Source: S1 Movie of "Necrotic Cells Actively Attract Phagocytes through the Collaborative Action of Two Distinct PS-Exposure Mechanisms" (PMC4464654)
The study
The authors use the nematode C. elegans to ask how neurons dying by necrosis are recognised by the cells that engulf them, and whether the lipid phosphatidylserine (PS), a known "eat me" signal on apoptotic cells, is involved.

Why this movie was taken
It follows PLML and PLMR, two touch neurons in the tail, in one living mec-4(e1611dm) embryo; this dominant ion-channel mutation makes touch neurons undergo necrosis. DIC shows cell morphology. Pmec-7 GFP marks touch neurons once they are specified. Pdyn-1 MFG-E8::mCherry (red) is a secreted reporter that binds PS exposed on cell surfaces; the secreted reporter can also be seen in the intestinal lumen. Arrowheads mark the touch neurons, living or necrotic; arrows mark apoptotic cells. The opening frame has a text card beside DIC; the last has DIC left and red right; the layout in between may vary. Framing and magnification differ between the first and last frames. The printed clock runs from 470 to 840 min after first cleavage. Recording used 40 z-sections 0.5 µm apart, every 5 min, but the 31 frames cannot include every time point. No scale bar is printed on the frames seen.

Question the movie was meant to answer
Does PS become detectable on the surface of these touch neurons, and if so, when relative to their specification and changes in shape?

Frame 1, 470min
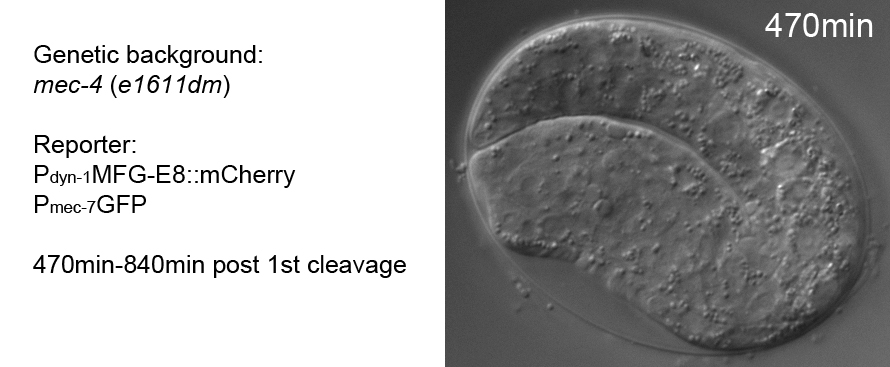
The embryo is elongating inside its eggshell, and its body is already folded back on itself with a deep cleft between the two limbs. The granules, densest toward the bend, are probably mostly gut and yolk granules. In the tail, the paired touch neurons PLML and PLMR normally become mechanosensors, using MEC-4, a subunit of a sodium channel of the DEG/ENaC family. Other work shows that the dominant mec-4 mutation holds this channel open, so cation influx and calcium overload make the neurons swell and die, after which neighbouring cells engulf them. Healthy cells keep PS on the inner face of the plasma membrane, whereas apoptotic cells expose it outside, where engulfing cells recognise it. Secreted MFG-E8::mCherry will test whether necrotic neurons expose it too, while Pmec-7 GFP shows when each neuron has taken on touch-cell identity.

At 470 min, no swollen, vacuole-like cell is evident in this focal plane. One small, raised, button-like disc in the smoother limb resembles an apoptotic corpse, which would fit the developmental deaths common at this age, though no arrow marks it. With only DIC shown, neither touch-neuron identity nor PS exposure can be judged yet.

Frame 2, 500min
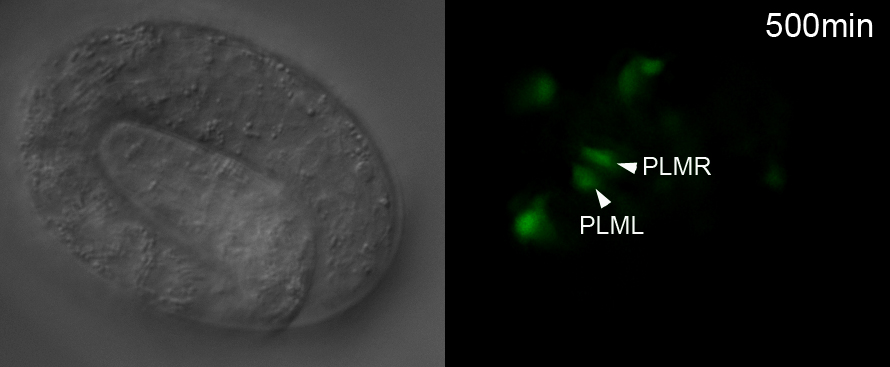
PLML and PLMR have taken on touch-neuron identity by 500 min: Pmec-7 GFP fills two neighbouring cell bodies near the end of the inner, tapering limb, which their position identifies as the tail. GFP was not shown at 470 min, so the promoter may have switched on earlier, especially as GFP needs time to accumulate and mature. mec-7 encodes a touch-neuron tubulin. Other work places it and mec-4 under the same regulators, UNC-86 and MEC-3, so these neurons are probably beginning to make the toxic channel too.

Both cells are still compact, PLMR narrow and elongated, PLML more wedge-shaped, and DIC shows no obvious vacuole-like swelling in the tail. Specification therefore precedes visible necrosis, perhaps because enough channel must accumulate before ion influx becomes damaging. The other GFP-positive cells are unlabelled; some may be ALM touch neurons. The body has lengthened and folded further. MFG-E8 is not shown, so PS exposure remains untested.

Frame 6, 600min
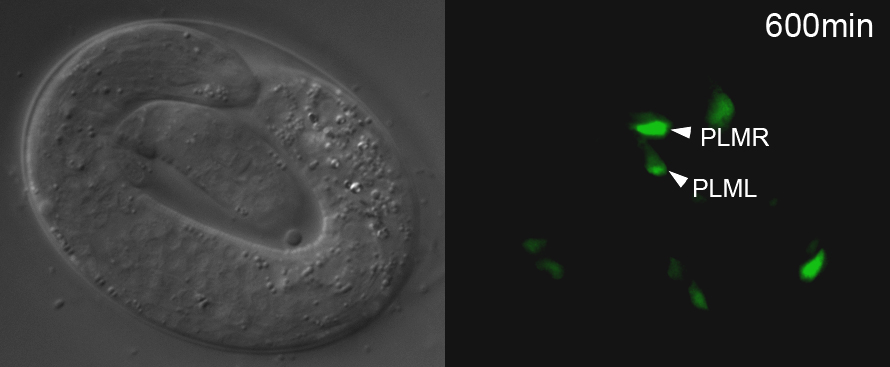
PLML and PLMR continue to live and differentiate 100 minutes after they were first identified. Pmec-7 GFP still fills both cells, showing that touch-cell expression persists and probably builds up, although the changed background prevents a direct brightness comparison with 500 min. Both somata go from compact to more spindle-shaped, and PLML now tapers on one side, possibly into an early process. Neither is ballooning, so any channel leak is probably still below the level that overwhelms ion balance. PLML's dimness relative to PLMR is probably a depth effect, since their relative brightness varied as the embryo turned.

The embryo keeps shifting position and the pair exchange places, consistent with rolling driven by working body-wall muscles. Further elongation folds the longer body more tightly. A small disc now lies in the cleft between limbs, so the similar disc at 470 min might have been a polar body or shed cell rather than a corpse within tissue. Without MFG-E8 shown, PS remains untested.

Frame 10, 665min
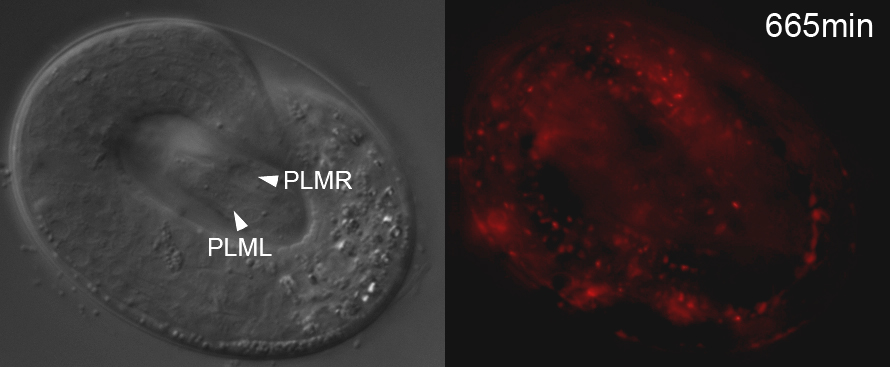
PLML and PLMR remain alive, with no PS detectable on their surfaces, more than two and a half hours after they were seen to have touch-neuron identity. MFG-E8 is now shown, from 640 min on, giving the first direct tests: at 660 and 665 min neither named neuron carries a rim of reporter that stands out from the surrounding tissue, although a cluster of bright puncta lies beside the pair at 660 min. DIC shows no swelling, so specification alone does not bring PS out, and any channel leak has probably not yet overwhelmed the cells.

GFP at 610 min showed both somata drawn out, PLML with a longer taper, strengthening the idea of early neurite growth, though GFP is not shown now.

The reporter is clearly being made: bright puncta lie across the embryo. In larvae carrying this reporter such puncta are described as nonspecific MFG-E8 aggregates (PMC7904182), so brightness alone does not mean exposed PS; only a line that follows a cell's edge does. Their pattern shifts even between 660 and 665 min as the muscle-driven embryo turns, so the overall dimming is probably a change of focal plane or orientation.

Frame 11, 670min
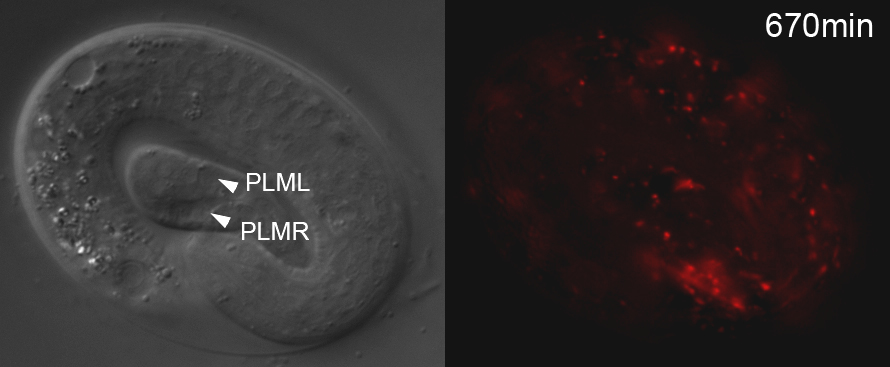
PLML and PLMR remain unswollen in DIC, and neither shows convincing surface PS, so the cells still appear to be in the period between touch-cell specification and visible necrosis. MFG-E8 does not outline either marked soma. A bright, irregular patch lies in the tail close to PLML, with small puncta between and beside the neurons. Local PS exposure beginning there cannot be excluded, but the patch sits beside the indicated cell and could be reporter in gut lumen, secretory vesicles or a neighbouring cell. A ring that stays with the soma as the embryo moves would be stronger evidence.

The embryo has turned over within five minutes: the tail and granule-rich bend now face the opposite way, and the neurons have exchanged places. Such rapid movement fits body-wall muscle activity and probably explains the changed reporter pattern. Two smooth round structures among the gut granules are unmarked and lack a distinct MFG-E8 ring; they may be large nuclei rather than dying cells.

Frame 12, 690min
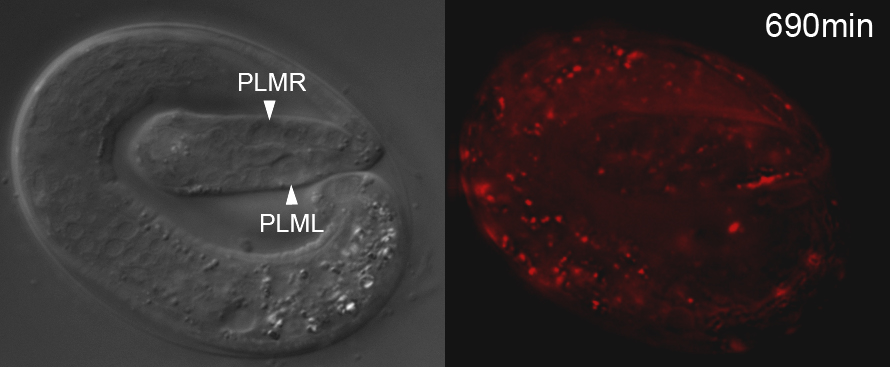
PLML and PLMR are still alive and unswollen 20 minutes later, with no convincing sign of surface PS. DIC shows both neurons embedded in smooth tail tissue on opposite flanks, as expected for a left-right pair seen from the dorsal or ventral side, and MFG-E8 encircles neither. At least three hours of touch-cell identity have therefore not been enough for PS exposure to become clear; any MEC-4 channel leak is probably still being offset by ion pumps and calcium buffering.

One signal deserves following: a bright MFG-E8 streak starts beside PLML and runs along the limb's edge, and the irregular patch at 670 min also lay near this neuron. Its line-like shape fits reporter in a lumen or between apposed surfaces better than a labelled soma, though early local exposure remains possible.

The embryo has turned again, which probably explains why puncta in the outer limb now look more numerous.

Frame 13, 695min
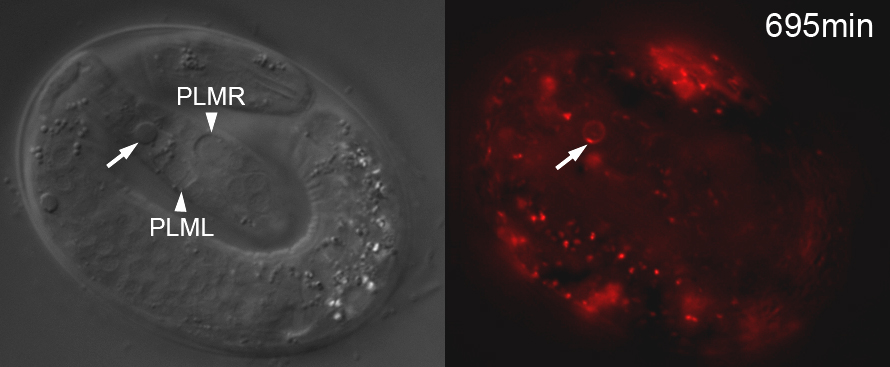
A nearby apoptotic cell now exposes PS, providing the internal control this test needed. The small, round corpse marked in DIC carries a thin, closed MFG-E8 ring around a dim centre, as expected for reporter bound to a cell surface. One side is brighter, perhaps where reporter collects against an engulfing neighbour, though PS could also be uneven. Secreted MFG-E8 can therefore reach and label a dying cell here, which makes the lack of a comparable ring around PLML or PLMR more meaningful.

PLMR is probably beginning to swell. In DIC it is now a smooth, round body, wider than the corpse and than its own slender soma at 600 min, where 690 min showed no such outline; PLML also has a rounded edge, less sharply cut. This is when the defect is expected: in other recordings of this mutant, PLM swelling becomes visible at about 695 min on average, after a first peak of cytoplasmic calcium (PMC7904182). The embryo has turned again, so a new view of the soma cannot be excluded from this frame alone. MFG-E8 shows only broken arcs near PLMR, so swelling appears before surface PS is resolvable. The broad bright patch in another limb lacks a corpse-like outline and is probably reporter in gut lumen or in cells making it.

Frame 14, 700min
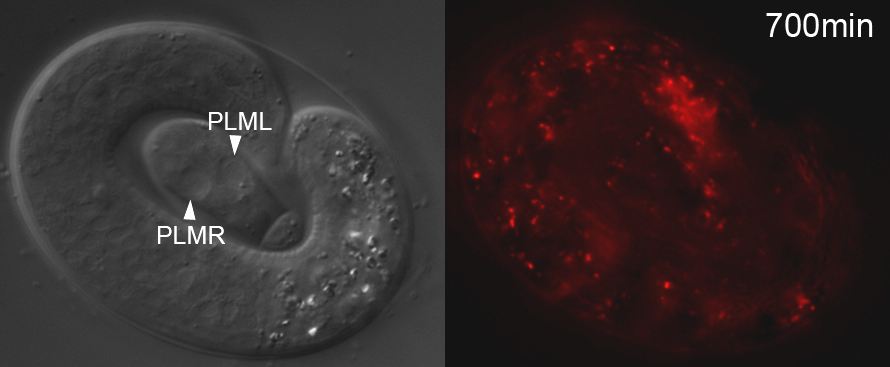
PLMR's rounded outline persists through another turn of the embryo, and PLML now shows one too, so both neurons have probably entered the early swelling phase of necrosis. PLMR is a smooth disc with a bright curved edge, and PLML a broader, softer-edged oval beside it; neither looks like the spindle-shaped soma of 600 min. Because the roundness survives as the tail rolls and the pair exchange sides, a chance view is a poor explanation. Swelling in both cells within minutes fits their shared lineage programme and their similar load of mutant channel, although the contours are still soft and could partly be neighbouring nuclei.

PS remains undetected. MFG-E8 leaves only scattered puncta within the tail, with no ring around either soma that stands out from the surrounding tissue, so early swelling does not by itself bring PS to a detectable level. The broad bright signal in the neighbouring limb has an irregular, elongated form that still fits reporter in gut lumen or producing cells better than PS on a neuron.

The apoptotic corpse and its ring are no longer seen. The movement probably carried them out of this plane; five minutes without a view does not show that the corpse was degraded.

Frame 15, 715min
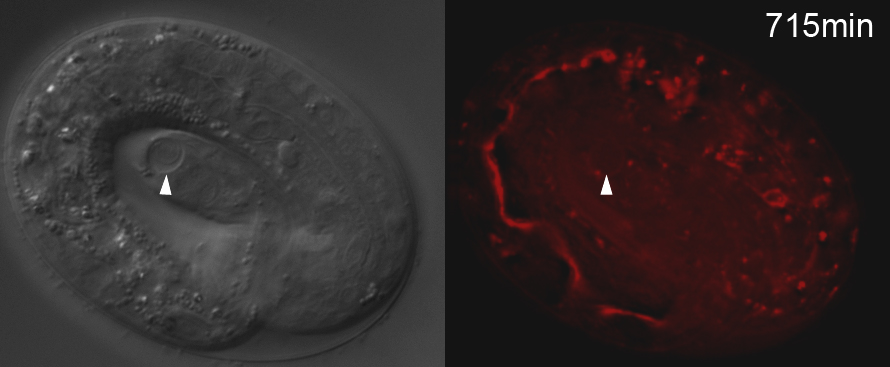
One touch neuron is now unmistakably necrotic and carries the first weak sign of surface PS. The marked cell in the tail is a smooth, round, sharply bounded, vacuole-like body, larger and crisper than the rounded somata at 700 min; a second, concentric outline inside it is probably its nucleus, so the cytoplasm has swollen around a nucleus that is still intact. Cation influx through the mutant MEC-4 channel, with water following, has probably outrun the cell's pumps. The arrowhead carries no name, so whether this is PLML or PLMR is unclear, and its partner is not marked.

MFG-E8 now draws a thin, faint rim that follows about four fifths of the cell's edge around a darker interior, where 700 min gave no rim on either neuron. It is weak, but it matches the DIC outline better than any chance alignment in the surrounding tissue. Visible swelling came first, at 695 to 700 min, so PS reaches the surface within about 5 to 25 minutes of it, if this is one of the cells seen swelling then.

An unmarked cell in another limb carries a brighter ring, possibly an apoptotic corpse. The continuous bright line through the granule-rich limb is most likely reporter in the gut lumen.

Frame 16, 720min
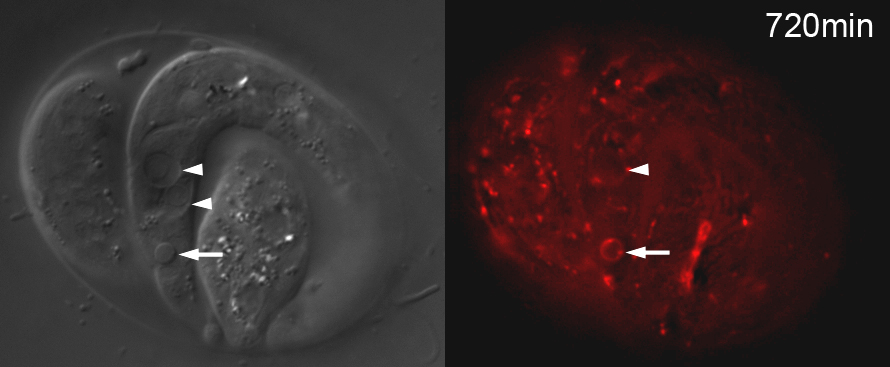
Both touch neurons are now visibly swollen, and the rim of PS on the larger one persists after the embryo turns again. The larger neuron remains a smooth, round, vacuole-like body, clearly wider than the compact apoptotic corpse farther along the same limb. That size difference fits opposite volume changes, with apoptotic cells shrinking while channel-driven ion and water entry inflates the neuron. Its partner, also marked, is a rounded body lying against it, with a circular inner outline that is probably its nucleus; it is softer-edged and looks smaller, so it may lag or be cut off-centre.

MFG-E8 follows most of the larger neuron's edge around a dark interior, although puncta on the rim and brighter haze make it uneven. The same cell outline is thus labelled in two consecutive views, which favours surface PS over scattered vesicles. The partner shows only broken arcs and no convincing rim. The corpse's closed ring stands out roughly four times as strongly from its surroundings, so PS on the neuron is still sparse.

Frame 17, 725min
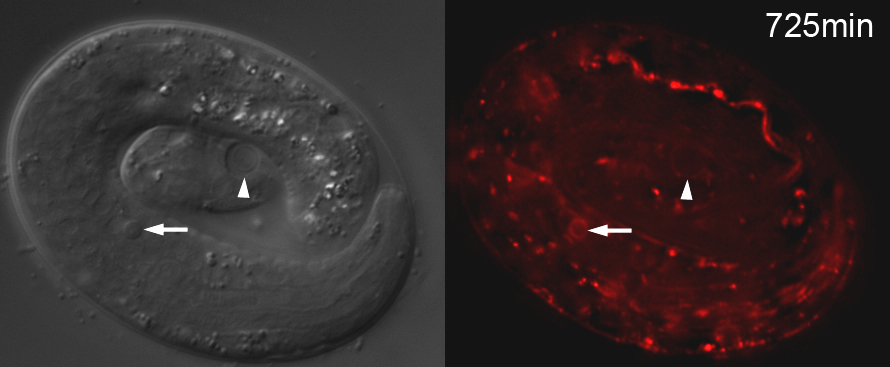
The necrotic neuron's PS rim becomes clearer. A thin MFG-E8 line follows almost the whole of the swollen cell's smooth, round outline, and the interior stays dark. It is the third view in a row in which reporter tracks this cell type's edge while the embryo turns, so surface PS is now the best explanation, even though the signal stands only a little above the haze.

The neuron has not measurably widened since 715 min, so PS is gathering on a cell whose swelling, at least in this plane, is not rising at the same pace. Rising calcium probably drives it: in other recordings of this mutant, calcium peaks recur just before PS is detected, and efficient exposure depends on ANOH-1, a relative of calcium-activated lipid scramblases (PMC7904182). Neither was imaged here.

The marked apoptotic cell has a much clearer ring but lies in a different limb, so it is probably not the 720 min corpse. The partner neuron is unmarked here, and the sharp winding line beside the gut granules fits reporter in the intestinal lumen.

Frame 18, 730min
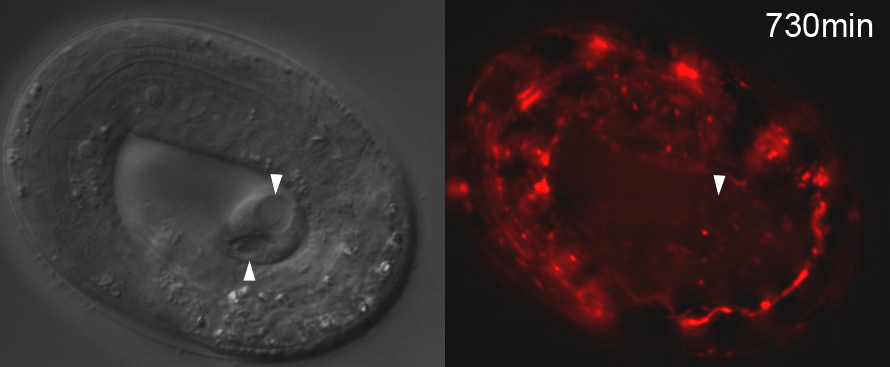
Both PLM neurons remain swollen as the embryo turns and the tail appears as a small, rounded profile in the space between limbs. One marked neuron is a smooth, round, sharply bounded body filling much of the tail's width, about as wide as at 715 to 725 min; its partner shows a raised oval contour, agreeing with the rounded body seen beside it at 720 min. Their different outlines could reflect unequal channel build-up or ion-pump capacity, but the tail is now viewed nearly end-on, so depth may account for much of it.

PS exposure does not look stronger in this view. MFG-E8 gives only a partial arc along one side of the rounder neuron, weaker than the near-complete rim of 725 min, and nothing clear on the partner. A cell is unlikely to withdraw its PS in five minutes, so the cell edge probably lies partly off focus while the signal is still close to the detection limit. Reporter is brighter in the surrounding limbs, largely as a result of the turn, and the curved line through the granule-rich limb still fits gut lumen.

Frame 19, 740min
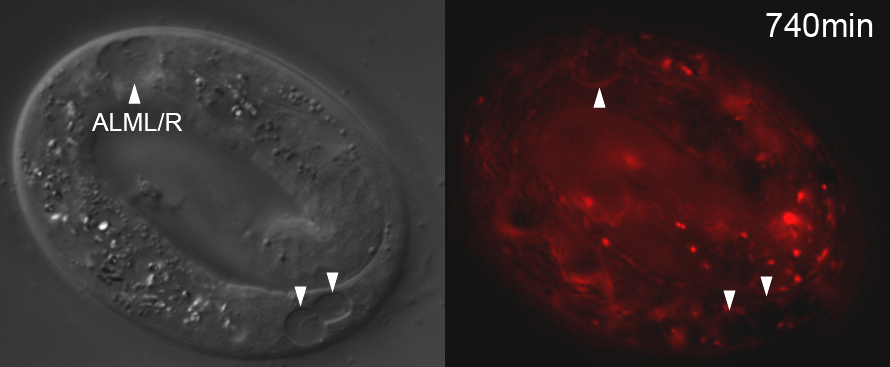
A third touch neuron, an ALM cell in the body wall (left or right not resolved), is also necrotic and appears to expose PS. DIC shows it as a large, rounded, vacuole-like body, and a thin MFG-E8 rim follows its inward-facing edge and part of its sides around a dark interior. The mutant channel thus has the same two consequences, swelling and surface PS, in touch neurons at both ends of the body. Neither its swelling nor its PS onset was caught, so their order in ALM is unknown.

PLML and PLMR now lie against each other as two smooth, swollen profiles, one of them overlapping the other, with an inner outline in the nearer cell that is probably its nucleus. That cell carries a weak MFG-E8 rim, clearest along its outer side and near its top, around a dark interior; this agrees with the rim seen at 725 min and supports the view that 730 min missed it for optical reasons. The other PLM neuron has no clear rim. ALM is at least as wide as the PLM cells, so it may have begun dying at about the same time or a little earlier.

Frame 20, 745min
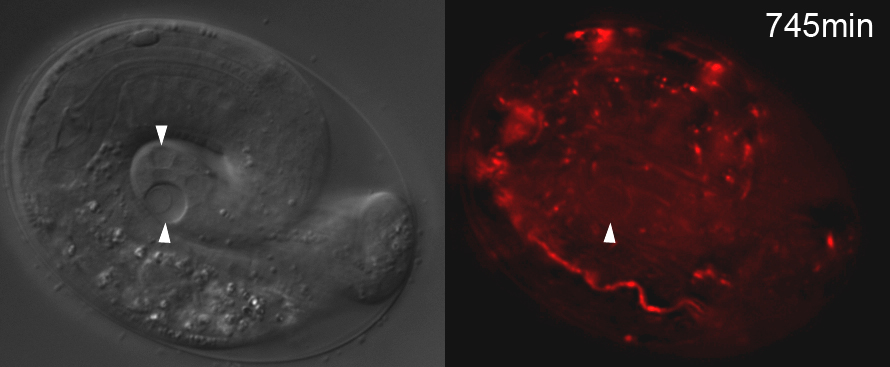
At least one PLM neuron exposes PS over most of its surface while it continues to swell. It is a large, smooth, vacuole-like body filling much of the tail's width, now about a fifth wider than at 715 min, so ion and water entry has gone on for at least half an hour. A faint MFG-E8 line follows about four fifths of its outline around an interior of similar or slightly lower brightness. Signal on an expanding membrane must be spread over more area, so the weak rim does not mean that little new PS is arriving.

The inner outline, probably the nucleus, is still visible within the swollen cell, so the neuron has not disintegrated. The partner, also marked in DIC, has a smaller, less sharply bounded profile and no distinct rim. It may be less swollen or simply cut off-centre. ALM is not marked in this view, so its PS cannot be followed. The bright, winding line in the granule-rich limb is most likely reporter in the intestinal lumen, not neuronal PS.

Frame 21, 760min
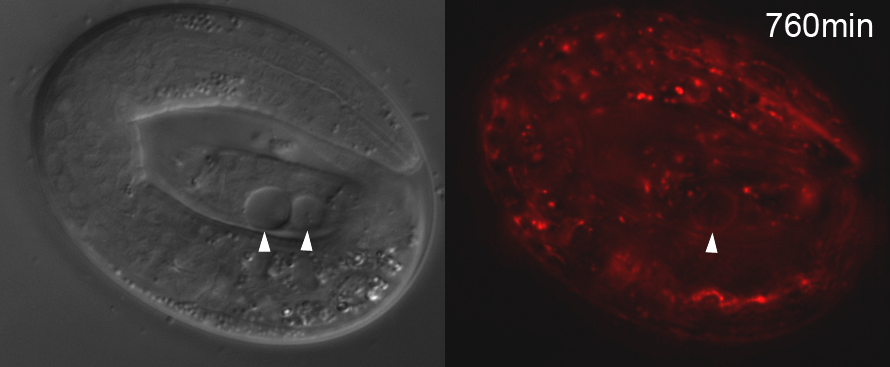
Both PLM neurons are plainly necrotic: they lie against each other in the tail as two smooth, round, vacuole-like bodies, one larger than the other. The smaller partner, poorly bounded at 745 min, now has a distinct curved edge and is about two thirds as wide as its neighbour. The larger cell is only slightly wider than 15 minutes ago, about a quarter wider than at 715 min, which corresponds to roughly twice the volume. The inner outline seen in earlier views is no longer distinct in either cell, perhaps because the nucleus is out of this plane or has lost contrast.

The larger neuron's PS rim is now easier to see. A thin MFG-E8 line follows almost its whole outline around a dark interior, and its return at the cell edge after another turn of the embryo confirms surface labelling. It remains weaker than the apoptotic corpses' rings seen earlier, so exposure builds gradually on the swollen cell. The smaller neuron has no convincing rim; the puncta near it are as common elsewhere.

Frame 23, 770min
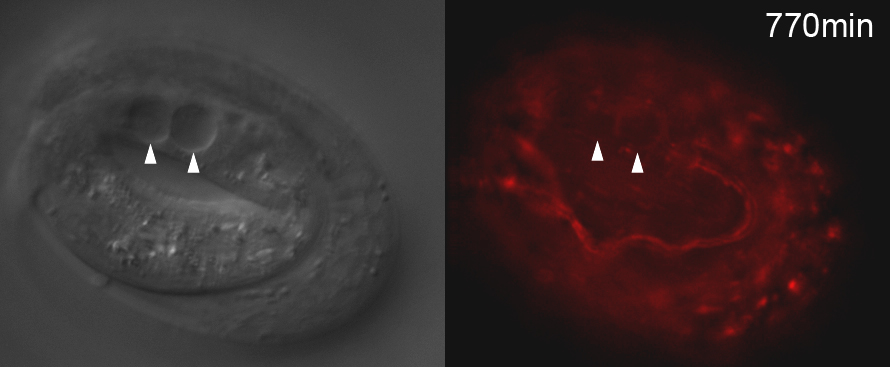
Surface PS on one necrotic touch neuron, probably a PLM cell, is now the clearest yet. At 765 min a thin, nearly complete MFG-E8 ring follows the round outline of the vacuole-like body in DIC and encloses a dark interior, and it stands out from its surroundings more strongly than the rims of 715 to 760 min. PS therefore accumulates over about 50 minutes after the first faint rim, rather than appearing all at once. Calcium-driven lipid scrambling that gradually adds to externalised PS would fit, but the movie does not test it.

At 770 min PLML and PLMR lie together as two round bodies. The smaller is now about four fifths as wide as the larger, up from two thirds at 760 min, so it has probably kept swelling, unless it is now simply cut nearer its middle. The larger keeps a partial rim; the smaller barely exceeds the haze. The weaker rim probably reflects the softer focus after another turn, not PS loss.

MFG-E8 also traces a long, partly double line around the bend and into the tail limb, as expected for gut lumen. This supports the lumen reading of the streak near PLML at 690 min.

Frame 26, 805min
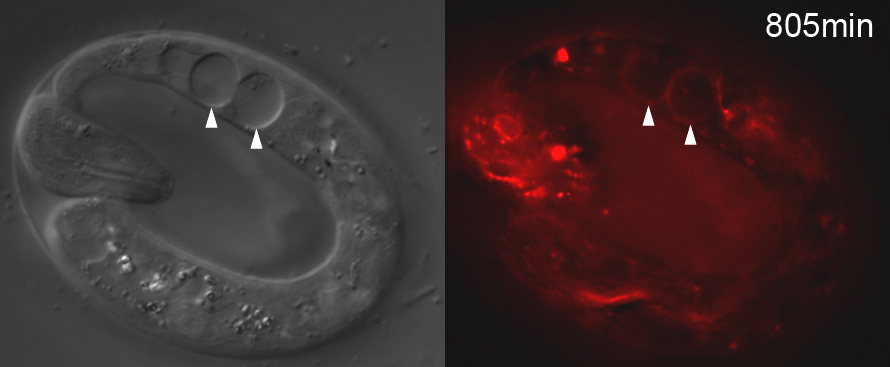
Both PLM necrotic neurons now expose PS, completing the sequence of specification, then swelling, then PS. At 800 min MFG-E8 outlines both round bodies around dark interiors, and at 805 min the two rims are still there after another turn of the embryo. One ring is nearly complete and strong; its partner's is fainter and partly broken. This supports the view that the 770 min weakening was optical, and the partner probably lags, though part of the difference may be depth.

The smaller neuron has caught up in size. At 785 min it was still about four fifths as wide as its neighbour, but by 800 to 805 min the two are nearly equal, sharply bounded spheres. The larger has widened only slightly since 770 min and is close to a plateau, at roughly two and a half times its volume at 715 min, so PS goes on accumulating as swelling slows. Small granules within the more strongly labelled cell may be remnants of its contents. Neither cell is shrinking, so no clearance by an engulfing neighbour is evident.

An unmarked head structure has a brighter ring, perhaps another corpse or pharyngeal tissue. Diffuse reporter between the body limbs suggests that some has escaped into the egg fluid.

